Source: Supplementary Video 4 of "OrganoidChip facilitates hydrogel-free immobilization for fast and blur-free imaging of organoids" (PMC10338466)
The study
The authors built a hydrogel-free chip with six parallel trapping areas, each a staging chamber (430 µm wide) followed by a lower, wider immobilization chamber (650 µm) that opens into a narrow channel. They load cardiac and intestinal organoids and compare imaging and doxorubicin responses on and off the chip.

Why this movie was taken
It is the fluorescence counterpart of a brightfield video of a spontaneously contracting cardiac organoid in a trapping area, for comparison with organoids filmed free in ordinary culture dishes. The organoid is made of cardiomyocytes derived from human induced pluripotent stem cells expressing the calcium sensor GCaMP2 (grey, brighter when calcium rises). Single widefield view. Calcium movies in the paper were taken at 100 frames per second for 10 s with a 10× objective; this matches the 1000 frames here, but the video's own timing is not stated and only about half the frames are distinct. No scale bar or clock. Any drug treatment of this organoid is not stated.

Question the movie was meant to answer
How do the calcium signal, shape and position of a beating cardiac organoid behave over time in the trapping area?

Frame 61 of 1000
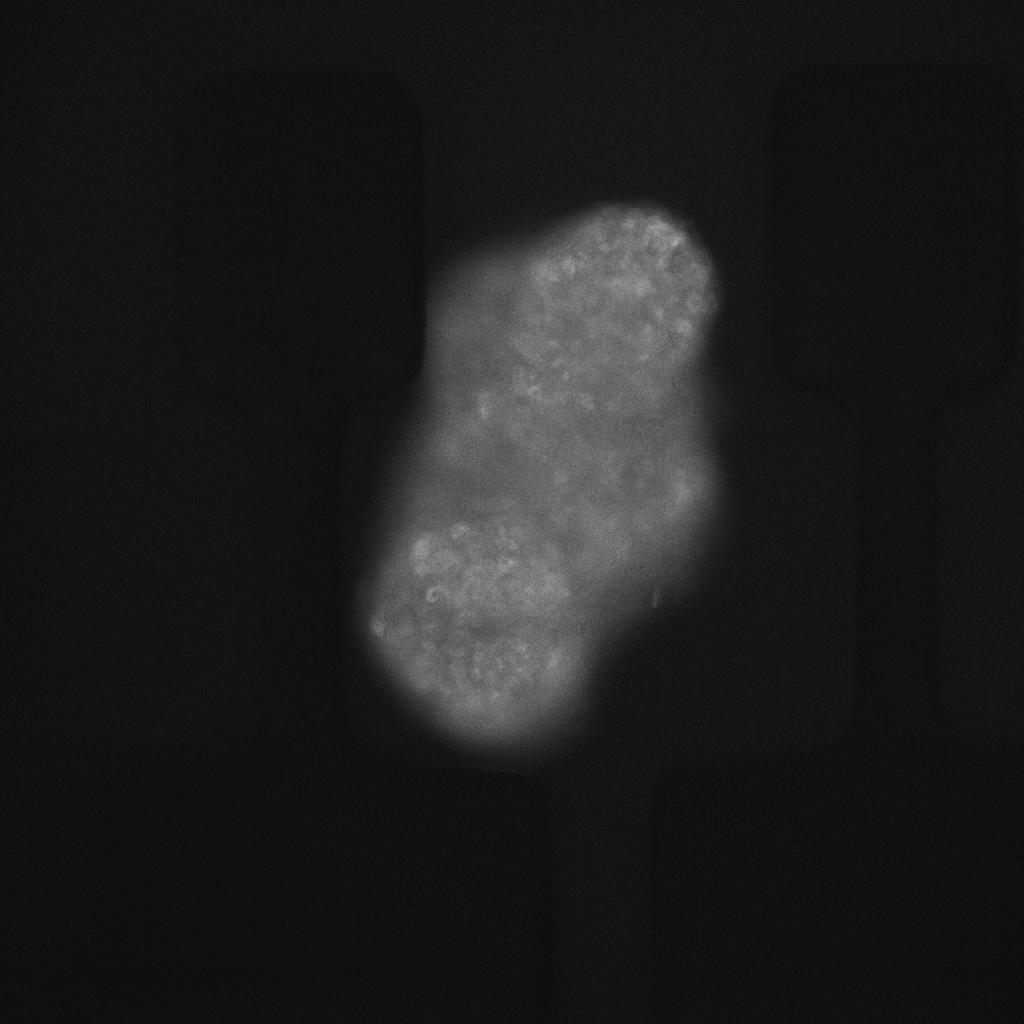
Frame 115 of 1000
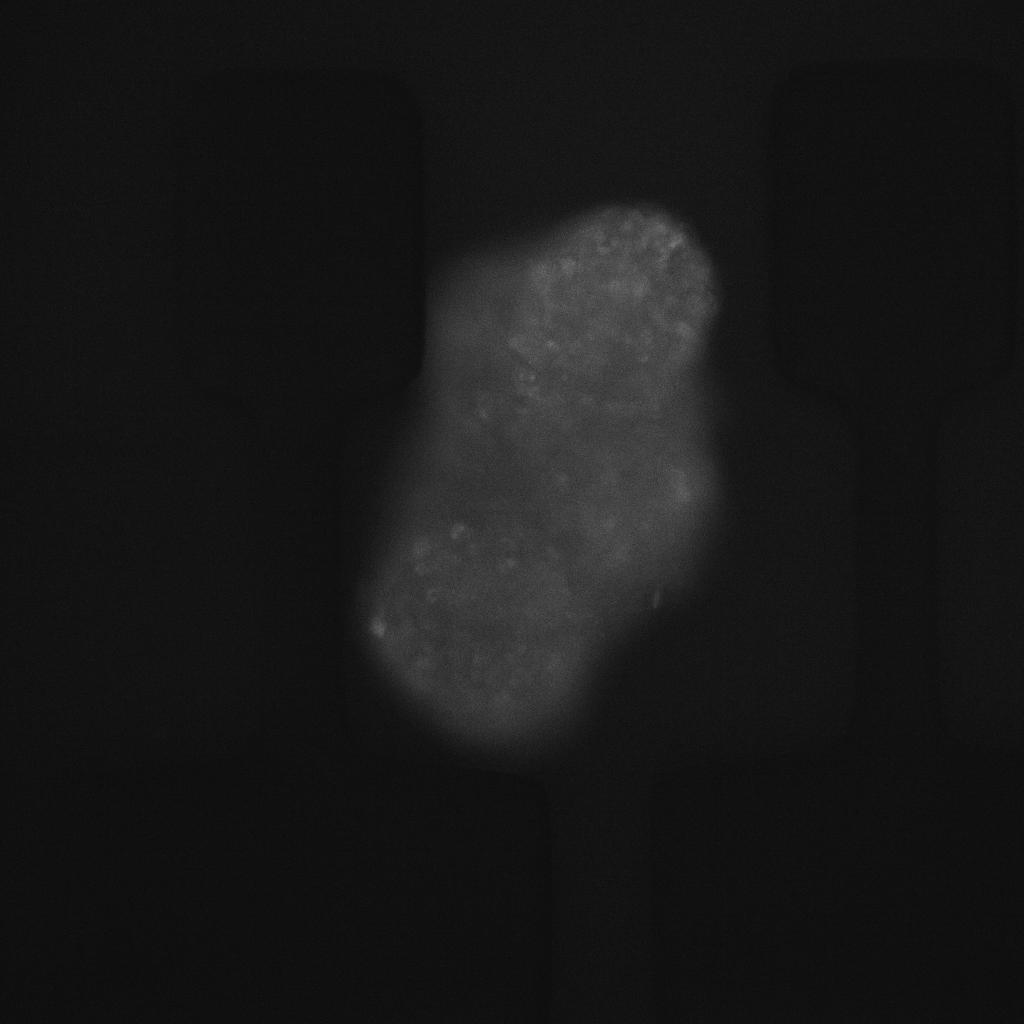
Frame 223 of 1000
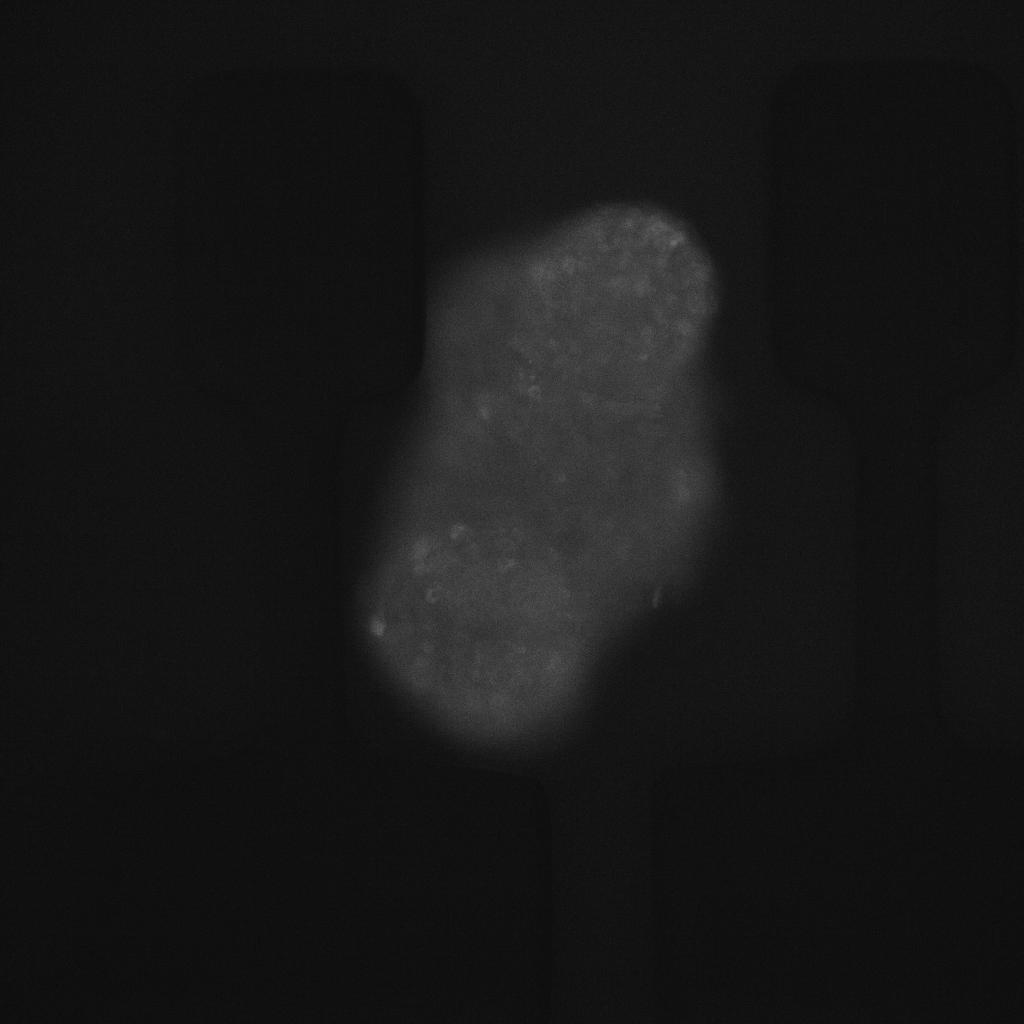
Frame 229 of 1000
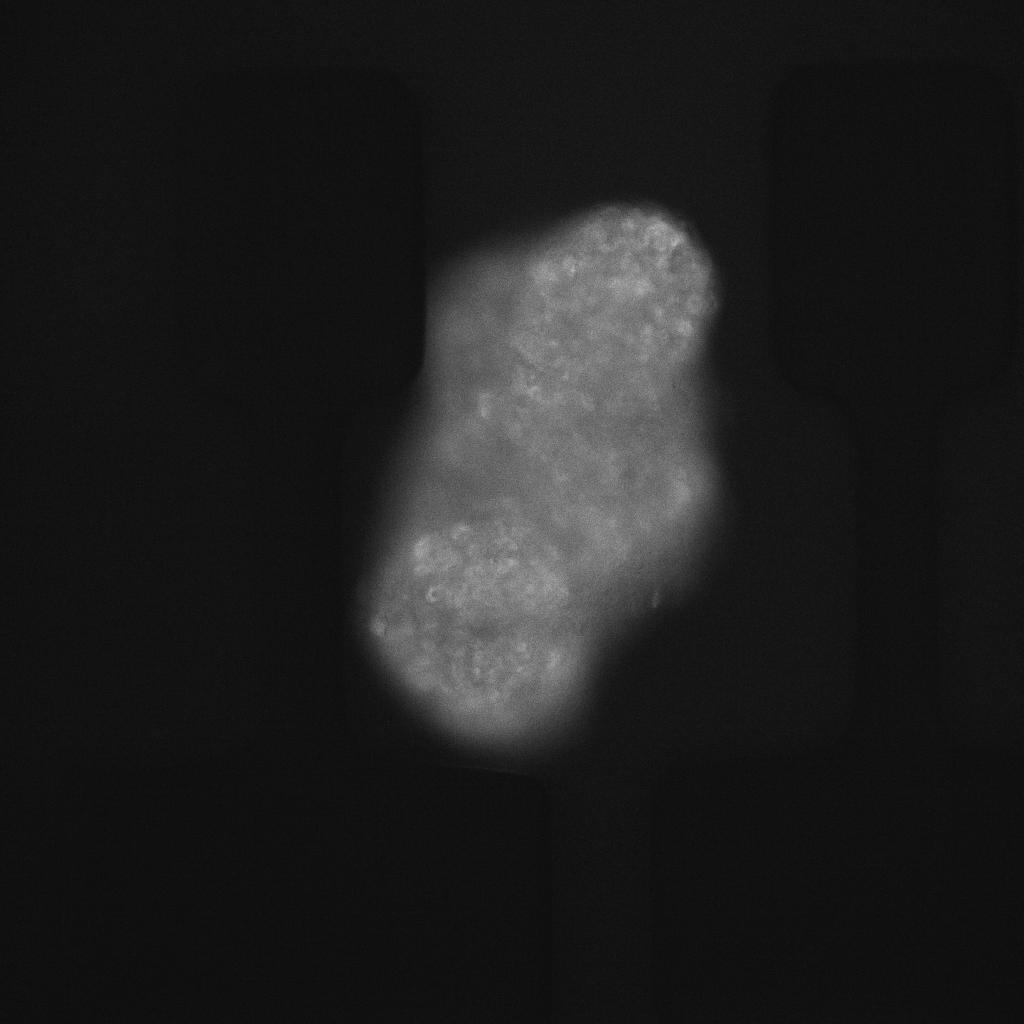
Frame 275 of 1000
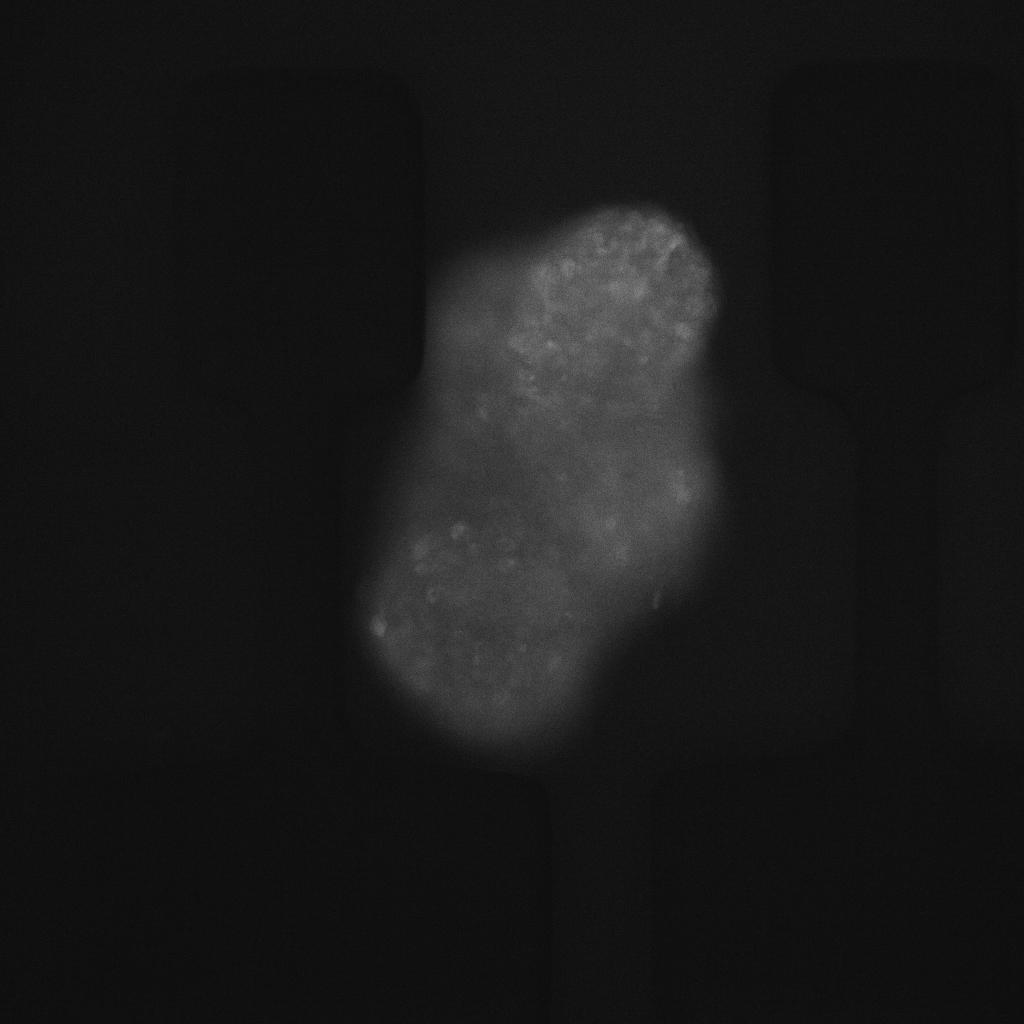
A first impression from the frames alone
One organoid that fires as a unit contains two stable territories with different calcium transient durations. All regions brighten together (61, 229, 399, 577, 745, 913). At 86, 257, 428, 599, 770 and 941 the upper lobe and flank are bright while the lower lobe and opposite waist have already dimmed. The pattern recurs in all six beats and vanishes at rest, so it is not fixed uneven expression or illumination. By the notes, late falls run at similar rates, so the difference is mainly how long calcium stays high. Inference: the territories differ in action potential plateau or sarcoplasmic reticulum release, perhaps because aggregates of different subtype or maturity fused. A whole-organoid trace would merge them into one broad transient, which matters for drug readouts such as doxorubicin.

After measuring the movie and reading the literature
One beating heart organoid, two calcium time courses
In the one lab-grown piece of human heart muscle filmed here, all parts light up almost together on each of six beats, but one part lets its calcium fall about 0.1 second earlier than the rest, in the same pattern every time.

What cannot be tested comes first: there is no voltage, marker or drug data for this organoid, and contraction lasts equally long in both lobes, in two beats here and two in what looks like the same organoid in brightfield. The cause is therefore open. The pattern itself is not.

In this one organoid, on 6 of 6 beats, every part starts to brighten within about 11 ms. The lower lobe and the waist above it peak about 0.1 s after the upstroke begins and then fall; the upper lobe and right flank go on rising for about another 0.09 s and reach a higher level. At half height the two territories last 31 and 42 file frames, about 0.31 and 0.42 s if a file frame is 10 ms, as the beat spacing in Fig 1a implies. Pixel maps are two-peaked and almost identical between beats (correlation 0.996). Two time courses account for nearly all the signal, though a third of pixels are mixtures and a third mixture component improves the fit slightly.

Obvious artefacts do not produce this: no saturation, flat background, about two pixels of movement, and no gamma correction can shift the time of a peak. Scattered light would blur a difference, not make one. Resting brightness differs little, which argues against, without excluding, a sensor-expression effect.

Late decay constants are nearly equal (12.2 and 12.9 frames), so I infer that the difference lies in how long calcium is supplied, not in how it is cleared at the end. Cell subtype or maturity is a reasonable cause; fusion of aggregates is a guess.

One unlisted feature shares the border: before every beat calcium creeps up to 3-4% of amplitude in the short territory and about 1% in the long one. It resembles a pacemaker's diastolic rise, but activation order does not show that the beat starts there.

The split was not resolved in any other movie. In a second, freely moving organoid lobes differ in duration, but nine frames per beat is too coarse.

In the passages and figures I opened, the paper averages regions and mentions no regional difference. Its example box sits on this organoid's lower lobe, yet the drawn trace is closer to the upper lobe's. In this organoid the choice of region changes T75 by about 20% (46 against 57 frames). Contiguous long and short regions are already known for action potentials in human stem-cell cardiac clusters (PMC4700458). This is a clean single calcium example, not a new phenomenon.

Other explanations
1) Motion, focus or thickness: ~2 px movement against three- to four-fold brightness change; movement peaks after calcium. 3%. A fully motion-corrected duration map was not made.
2) Display non-linearity or static sensor saturation: gap survives gamma; saturation would bring the brighter region to half height earlier, but it is later (t50 3.5 against 2.1). 3%.
3) Sensor buffering from more GCaMP in the long territory: resting brightness is not clearly higher there, but that is an imperfect measure of expression. 7%.
4) Late activation: onset spread ~1 frame against ~10 frames at half height. Excluded as main cause.
5) Scattered light: real, mixes about a third of pixels; blurs a difference rather than making one.
6) Compression, low oxygen or drug acting locally: cannot tell; treatment is unstated. The border is diagonal, not along the chamber step. This would cause a real tissue difference, so it belongs inside the 0.85.

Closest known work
PMC4700458 (opened in passages): human embryonic stem-cell cardiac clusters; two-peaked APD80 histogram with contiguous long and short regions inside one cluster; 14 of 32 clusters held two groups, not intermingled. Same: long and short territories within one coupled human stem-cell cardiac aggregate. Differs: voltage, paced, attached clusters. What is left as new: a calcium version in a spontaneously beating, suspended organoid (n = 1), and a pre-beat calcium creep sharing the border. PMC10338466 (source) opened. PMC9054831 and PMC10076390 seen only as search results.

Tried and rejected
Optical flow gave ~6 px on a fixed wall and was discarded for patch correlation. A second registration of Video 2 failed (minimum correlation 0.03); the first kept a -14 to 42 px range, so only lobe averages with a beat bootstrap are used. The idea of only a longer plateau was narrowed: the long territory also peaks later and higher. Activation delay rejected. Shorter contraction of the lower lobe looked for and not found (D50 40.4 and 41.5 against 43.4 and 41.8 here; 45.6 and 44.6 against 45.5 and 43.3 in Video 3). Ramp slope against beat interval: five intervals, untestable.

